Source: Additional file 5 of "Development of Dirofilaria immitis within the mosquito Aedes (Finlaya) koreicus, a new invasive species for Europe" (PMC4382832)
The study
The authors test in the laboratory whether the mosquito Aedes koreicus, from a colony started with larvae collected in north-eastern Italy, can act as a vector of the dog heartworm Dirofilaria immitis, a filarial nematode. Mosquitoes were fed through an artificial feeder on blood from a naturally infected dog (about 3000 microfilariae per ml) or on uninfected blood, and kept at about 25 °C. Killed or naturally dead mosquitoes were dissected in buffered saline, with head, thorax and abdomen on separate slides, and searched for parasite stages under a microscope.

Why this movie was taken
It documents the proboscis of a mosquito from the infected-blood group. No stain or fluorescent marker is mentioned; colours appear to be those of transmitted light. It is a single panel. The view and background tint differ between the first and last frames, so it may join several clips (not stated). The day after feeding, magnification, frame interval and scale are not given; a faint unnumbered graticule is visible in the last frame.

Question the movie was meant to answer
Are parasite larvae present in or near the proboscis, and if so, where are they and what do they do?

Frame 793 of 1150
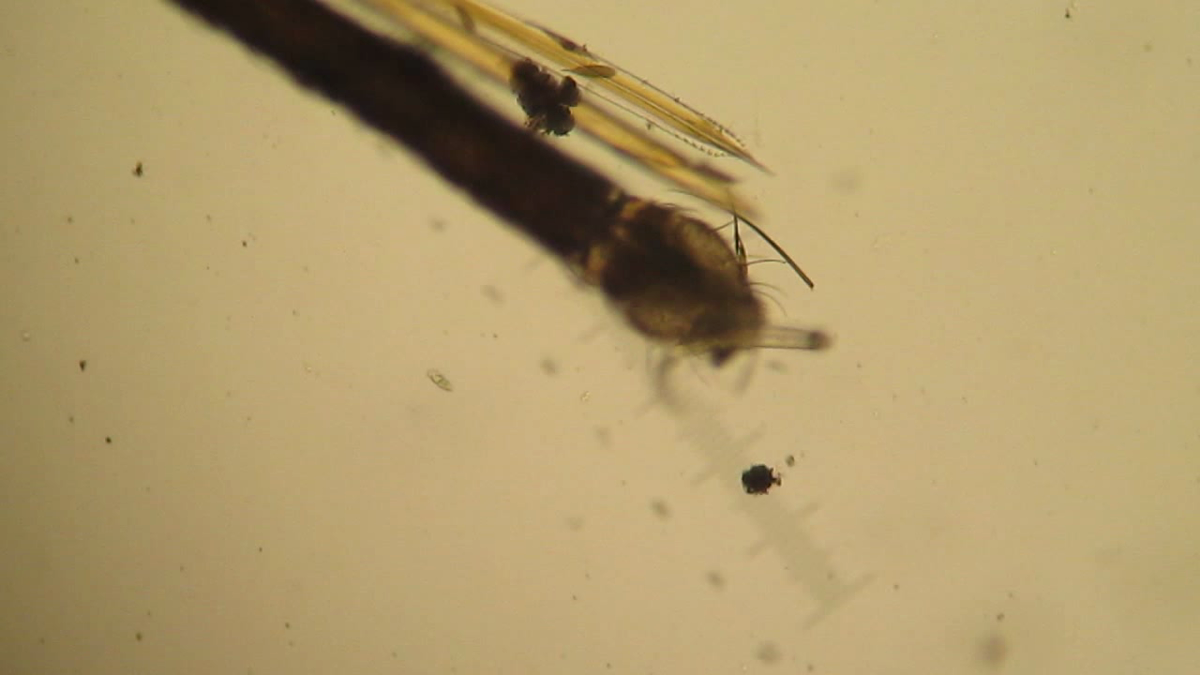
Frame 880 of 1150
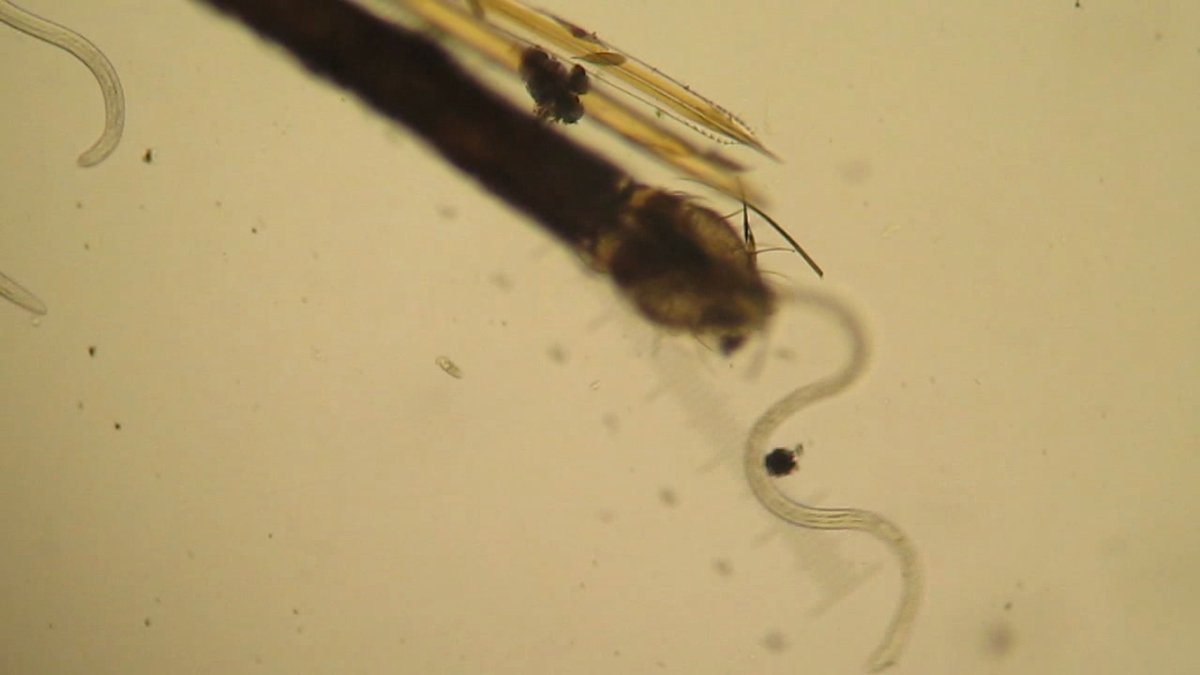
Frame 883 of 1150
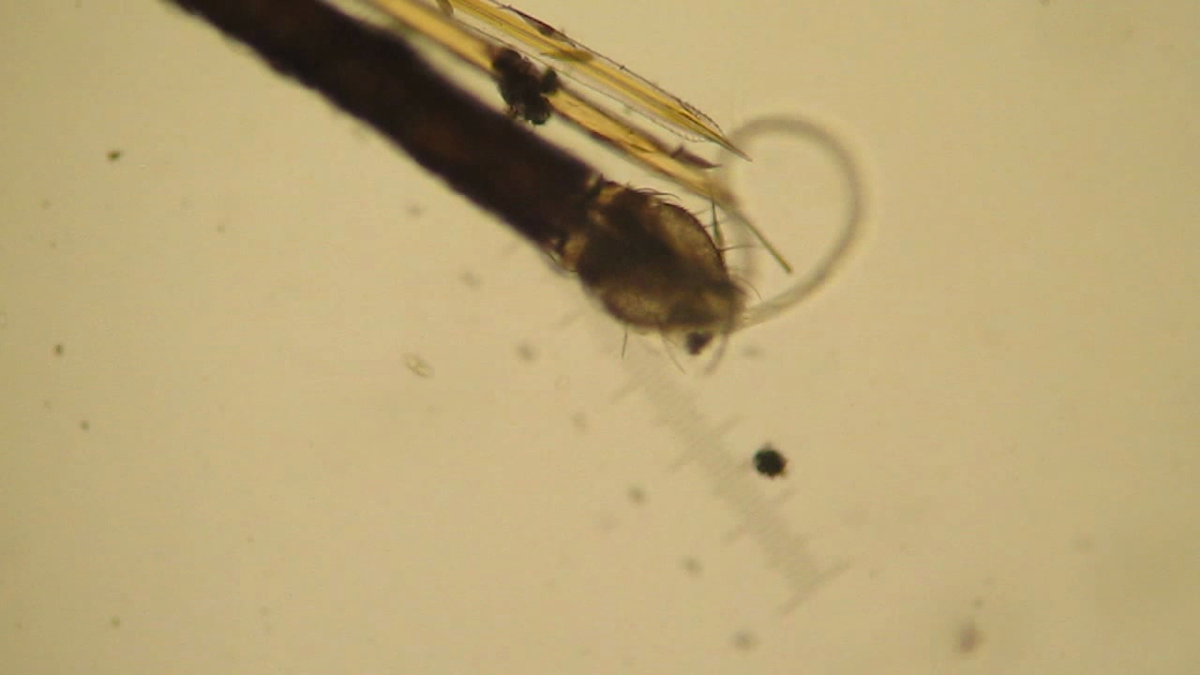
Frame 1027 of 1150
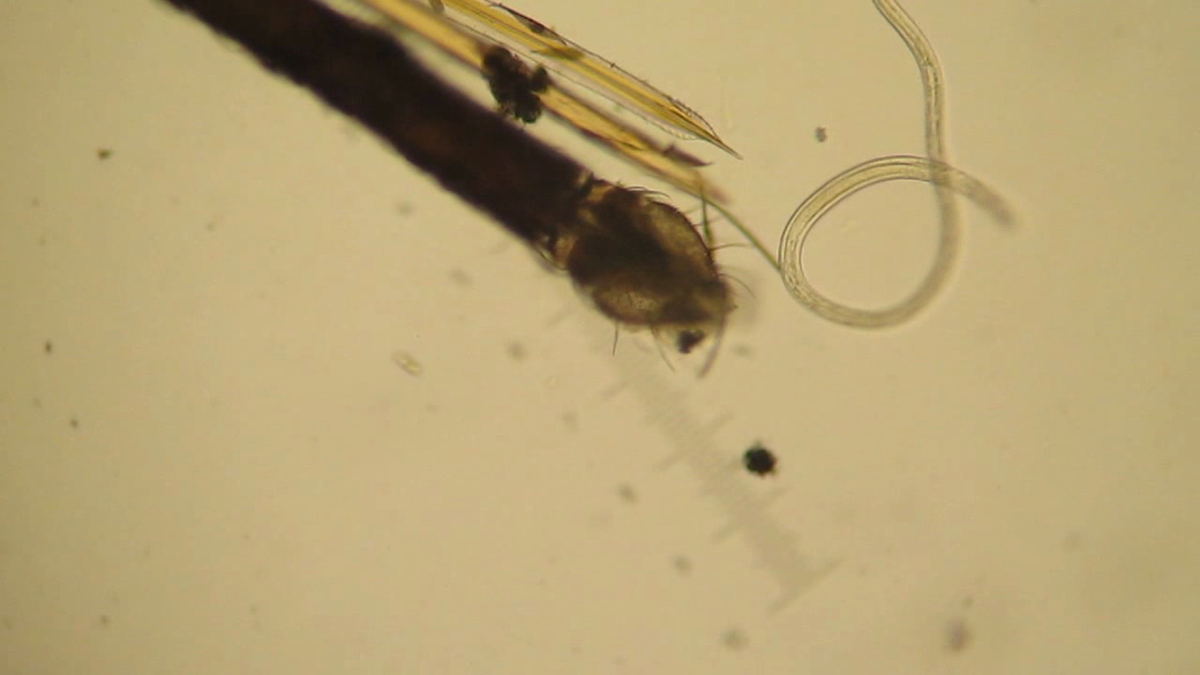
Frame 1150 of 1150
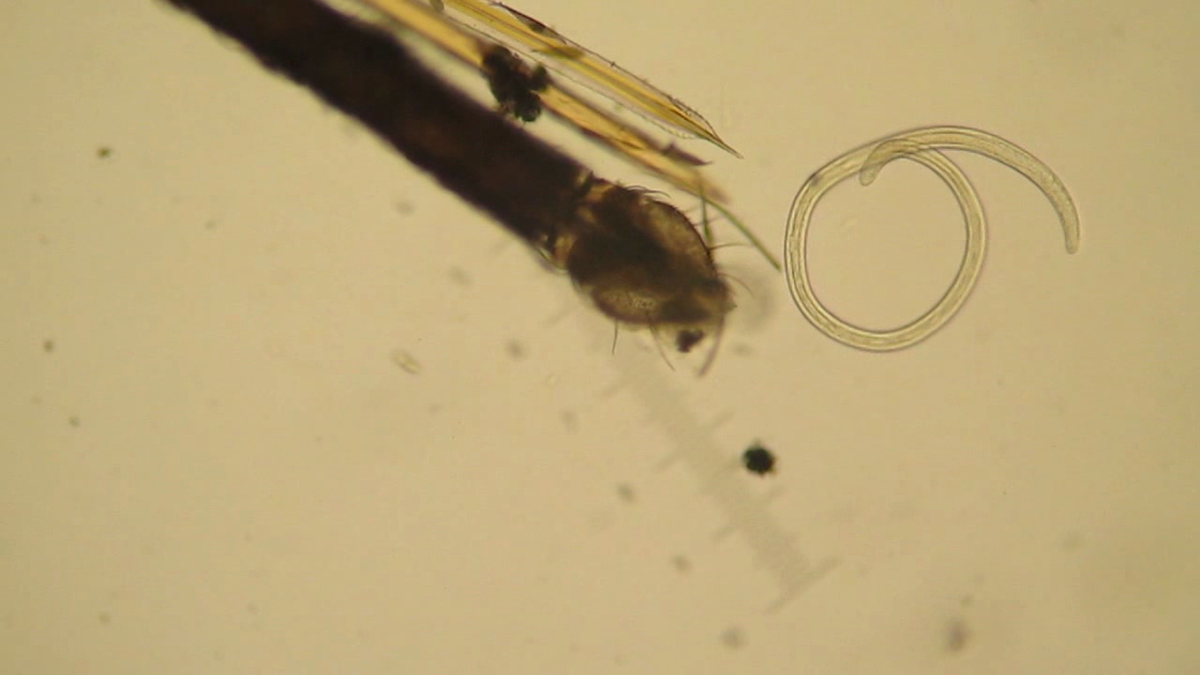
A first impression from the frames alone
A rounded bulge grows at the exit point soon after the first larva leaves. By about 1018 a blurred, rounded body is visible at the tip, and its margin becomes darker and larger to the end while labellar hairs stay equally sharp. Growth at the same spot so soon after release suggests a second larva using an opening the first kept plugged, possibly doubled up as a loop. Alternatively haemolymph, a clot or everted membrane is escaping once the plug is gone. Either reading would say something about the opening: it is reusable, or it leaks when unplugged.

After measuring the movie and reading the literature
Something swells out after a worm leaves
In the one exit filmed, a blurred rounded body begins to swell smoothly from a mosquito's mouthpart tip about 25-30 frames after a heartworm larva slips free, and the film cannot tell whether it is a fluid-filled blister or the bent body of another larva.

What the new body is cannot be settled: it lies outside the focal plane, no cuticle, gut, end or membrane edge is resolved, and the deciding tests, refocusing or staining, cannot be run on this film. The two tests I could add both went against the second-larva reading I first preferred.

That something appears is certain, in the 1 release filmed. A third-stage heartworm larva works free of the labellum, the soft tip of the proboscis, by about frame 953. The spot is then bare until about 973. From about 977-985 a blurred body grows there, from 7 darkened pixels at 977 to 2313 at 1145, its edge moving outward from 16 to 36 pixels. The footage is unbroken from 885 and a defocused speck beside the tip does not change, so drift, refocusing and splicing do not explain it. One correction: the margin stops darkening by about 1065; afterwards the body only enlarges, with a paler, not empty, inner part.

Could it be another larva? Its rim is about as dark as the equally blurred first larva, a larva-wide band fits better than a solid drop in 4 of 4 late windows, other larvae are loose nearby, and Fig. 5b shows two larval ends at one labellum. Against this, the outline expands almost perfectly smoothly, with residuals of 0.6-1.0 pixel, while the tethered first larva near the same tip moved by 2-9 pixels in 5 of 5 stretches. A known bend of that larva has a narrower rim and an empty inside; the bulge has neither. A bend gripped at both ends, more defocused, might still look like this, so a larva remains at about 37%.

A hollow blister, of pushed-out membrane or skinned-over haemolymph, fits the smooth, slowing growth, and a thin shell fits late frames as well as the larva band. It does not explain so dark a rim and fits worst at 1017-1025. I put it at about 45%. A solid drop or plug has about 11%.

That the first larva plugged the opening, and that the opening is re-used or leaks, is inference: the hole is never seen, and neither of the two other movies opened shows a proboscis.

The source paper reports larvae emerging from three mosquitoes' proboscises and cites this movie, but the passages read do not mention the bulge. Escape in a drop of haemolymph, and several larvae per mosquito, are known (PMC7789620). What is left as new is one short time course of known biology.

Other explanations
1. A further third-stage larva pushing out bent as an arch, about 37% (my first estimate was 55%; lowered after). FOR: crescent with constant rim darkness as it grows; peak density 0.085 against 0.08 for the defocused first larva; a larva-wide band beats a solid drop in 4 of 4 late windows, ties with a shell; summed density 111 is worth about 70-150 px of larva using 0.73-1.64 per px, which includes my estimate of 80-90 px for the visible arc but is loose; other larvae are free in the field; Fig. 5b shows two larval ends at one tip. AGAINST: far less movement than the tethered larva, though a bend held at both ends could move less; rim broader (half-widths 9-11 outer, 13-17 inner) than the known bend (5-6, 8-9), though that bend may be less defocused; the inside is not empty; at 1017-1025 disc and sphere fit slightly better than the band; no cuticle, gut or end resolved. Colour is not decisive: red/blue density ratio is 0.75 for the bulge, about 0.65-0.75 for larva 1, 0.64 for the static speck.
2. Solid drop, clot or tissue plug, about 11%. FOR: best fit at 1017-1025. AGAINST: worst fit in all 4 later windows.
3. A free larva drifting in beneath the tip, about 4%. AGAINST: the front starts at the tip and moves out evenly over at least -10 to +20 degrees.
4. Focus, drift or splice, about 2%. AGAINST: checks.
5. Remnant of the first larva, about 1%: it is free with both ends visible in a check.

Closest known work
Nearest: PMC7789620 (passages opened): D. immitis larvae leave mostly by the labellum, also the labial sheath, in a drop of haemolymph, and emerging larvae are counted per mosquito. So both main readings are known in kind. Left as new: a time course of something swelling from the tip just after one larva leaves, in 1 event.
PMC4382832 (source, passages and Figs 1, 4, 5 opened): same system; two larval ends at one tip, no time course.
PMC5319011 (passages opened): several Dirofilaria larvae in the proboscis of Aedes japonicus; no exit sequence in the passages read.
PMC6603047 (passages opened): another filaria in lymphatic vessels; a different setting.
Older classical work on escape from the labella was not reachable and may already describe this.

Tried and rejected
Unsharp filtering and averaging of aligned frames: no cuticle lines resolved. First centroid-jitter test (1.1 px against 0.3-0.5 px for the speck) was contaminated by the passing larva and mask; replaced by outline residuals. Those compare outline radius with ridge position over columns, so they are not identical measures; stage alignment for the tethered stretches was slightly worse (0.94-0.96). Fit at 1045-1057 was spoilt by the free larva. Known-bend readings at 833-857 did not find the bend (alignment 0.82-0.87 at 825-865; peak 0.01-0.015) and are discarded; 865 and 873 found it visibly. Growth exponents (0.78 for density) depend on the chosen start and do not separate the readings. Band and shell fits ran near parameter bounds.

